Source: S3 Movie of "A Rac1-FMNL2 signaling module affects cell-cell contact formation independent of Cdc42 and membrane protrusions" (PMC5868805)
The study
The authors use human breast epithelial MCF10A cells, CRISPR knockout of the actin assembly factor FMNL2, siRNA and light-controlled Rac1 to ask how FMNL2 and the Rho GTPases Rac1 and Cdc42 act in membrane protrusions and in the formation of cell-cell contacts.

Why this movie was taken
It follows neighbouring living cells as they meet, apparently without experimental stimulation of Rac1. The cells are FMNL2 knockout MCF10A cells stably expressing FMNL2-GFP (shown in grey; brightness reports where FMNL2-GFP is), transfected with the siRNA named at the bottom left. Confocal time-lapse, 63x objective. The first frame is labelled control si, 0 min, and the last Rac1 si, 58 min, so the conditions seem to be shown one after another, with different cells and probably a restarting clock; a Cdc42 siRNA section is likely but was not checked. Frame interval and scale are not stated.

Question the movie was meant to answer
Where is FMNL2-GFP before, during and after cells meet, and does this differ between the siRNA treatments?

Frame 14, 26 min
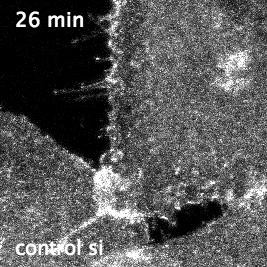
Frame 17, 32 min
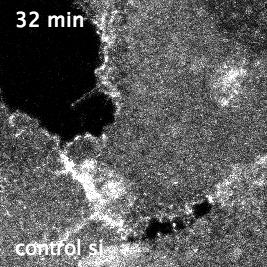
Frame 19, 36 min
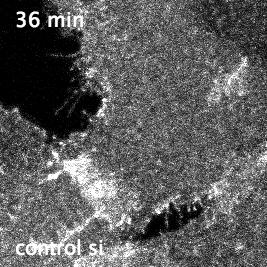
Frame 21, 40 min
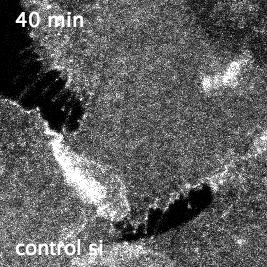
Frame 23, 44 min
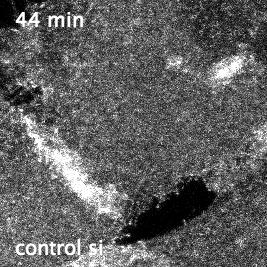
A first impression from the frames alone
Opposite edges of one cell work in anti-phase, so one gap closes while the other opens. The notes describe each gap separately, but together they look like a see-saw. From about 22 to 30 min the open edge withdraws and straightens while the lower slit almost seals. From 34 to 44 min the open edge advances and closes the large gap while the slit reaches its widest, cleanest state. From 50 to 54 min the large gap reopens and the slit narrows and gains bridges. At 58 min the slit reopens as the open margin stops withdrawing. The Rac1 siRNA pair shows something similar: the upper-right cell withdraws on one side while advancing on the other (about 4-12 min and 34-42 min). The first 16 min of the control do not fit cleanly, because both gaps shrink then. Inference: the slit may fail because the cell body is pulled toward the growing contact, or because membrane tension or an actin pool is shared, and not because of a local lack of FMNL2. This offers a mechanical alternative to the idea that low FMNL2 makes the slit weak.

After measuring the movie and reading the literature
One cell edge advances while its opposite withdraws
In one human breast cell, one side spread over a large gap for about 14 minutes while the other drew back from a slit; this happened clearly once, was not a repeating see-saw, and may be ordinary cell movement and re-spreading.

The tests that would decide this, perturbing one edge and measuring tension across many whole cells, cannot be run on this file. What can be counted is one clear opposed episode in one control cell; of the three claimed control phases only one holds in full.

That episode is real. Between 30 and 44 min the cell's open edge sweeps at least 108 px across the large gap, while its lower margin retreats 33 px and an almost sealed slit reopens from 107 to 2,736 px. The opposite wall of the slit, made by another cell, does not move, so this is neither stage drift nor the neighbour leaving.

The see-saw does not hold. From 22 to 30 min, when the open edge was said to withdraw, it is stationary; the only withdrawal is loss of one lamellipodium at 20-22 min. During 0-20 min both gaps shrink. After 44 min changes are small, partly out of frame, and positively correlated if anything. While both control edges are visible their velocities correlate weakly negatively (r=-0.38, p=0.035, uncorrected), but the wall of a different cell gives almost the same value (-0.34), and inside the striking window the step correlation is +0.08.

The Rac1 siRNA cell is mixed. Its correlation has similar size (r=-0.39) without significance (p=0.12), yet another cell's edge gives +0.07, which mildly favours something specific to the cell. Its early opposed motion looks like movement down and right. Later its lower margin falls back from 20 min, before the upper lamella appears at 34 min, so that lamella did not start the retreat. A sensitivity check shows the test would usually detect strong instantaneous coupling, though not weak or delayed coupling. In the two light-activated movies opposite edges are uncorrelated or barely move, and in Fig 3C both driven sides protrude.

My preferred explanation is translocation plus re-spreading. The nucleus moves left and down, supported by the wider field of Fig 5D, which shows the slit lying between two contacts of the same cell. Against a purely rigid version, nuclear motion nearly cancels along the slit normal, so some local retraction is needed. Its cause (tension, contractility or loss of grip) is untested, as is any role for local FMNL2.

The paper passages I read do not discuss or plot this, and Fig 4 concerns filopodia. Opposition between protruding and retracting sides is established by perturbation in neutrophil-like cells, with parts of the circuit in epithelial lines. Only the contact setting would be new, and one reversal in one cell does not establish it.

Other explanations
1. Long-range coupling through membrane tension or a shared actin pool (the first reader's idea), about 20%. For: opposed trends at 30-44 min; weak negative same-cell correlation in the control (p about 0.04) and of similar size in the Rac1 cell (r=-0.39, p=0.12) where the other cell's edge gives +0.07. Against: none of it survives as specific in the control (other cell's wall equally negative), step r=+0.08 inside the best window, both gaps shrink at 0-20 min, Rac1 lower edge begins retreating about 12 min before the upper lamella. Tension not measured.

2. Independent edges that trended oppositely once, about 15%. For: autocorrelated edges, one reversal, 11 of 17 opposite-signed steps, S2 uncorrelated. Against: nominal p about 0.04.

3. Stage drift or focus change, under 5%. Against: far slit wall static while the near wall moves 33 px; image mean steady at 90-97.

4. Local FMNL2 shortage at the slit: not separable in this movie, because FMNL2-GFP was not varied independently; it can coexist with the others.

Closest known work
Nearest opened: PMC13279283: local Rac-driven protrusion raises membrane tension and activates Rho at the opposite side. Same: one side protrudes while the opposite is driven to contract. Differs: optogenetics and reporters in neutrophil-like cells, core parts tested in resuspended or non-migratory epithelial lines; no contacts or slits. What would be left as new is only the cell-contact setting, which one episode here does not establish.

PMC10150694 (opened): competing fronts of one neutrophil; one retracts, with mechanical feedback. Differs: channels, no neighbours.

PMC4900667 (abstract only): membrane tension as a long-range inhibitor of actin assembly.

PMC3914813 (abstract only): lamellipodia appear and retract in all directions, close to the uncoupled rival.

PMC12454053, PMC7815704 (abstracts only): junction-associated lamellipodia and gap cycling in endothelium.

PMC5868805 (opened): source paper, same cells, no such analysis.

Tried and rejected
Gap-area segmentation over the whole movie: gaps merge in several of frames 3-8, so edge positions were used.
Lagged correlation over 16-44 min: no zero-lag peak; -0.60 at -2 frames versus -0.31 at 0.
Circular-shift nulls: significant-looking in short windows but few independent shifts, replaced by phase-randomised surrogates.
Background matching for drift: weak peaks even in the Rac1 half, where fixed debris is visible by eye.
Perinuclear bright body as motion marker: it splits.
Gap areas in S1 and S2: gaps merge, split and involve several cells.
Could not be run: laser ablation or local relaxation, many-cell statistics, whole-cell tracking (cells leave the frame), Cdc42 siRNA section (not in this file).

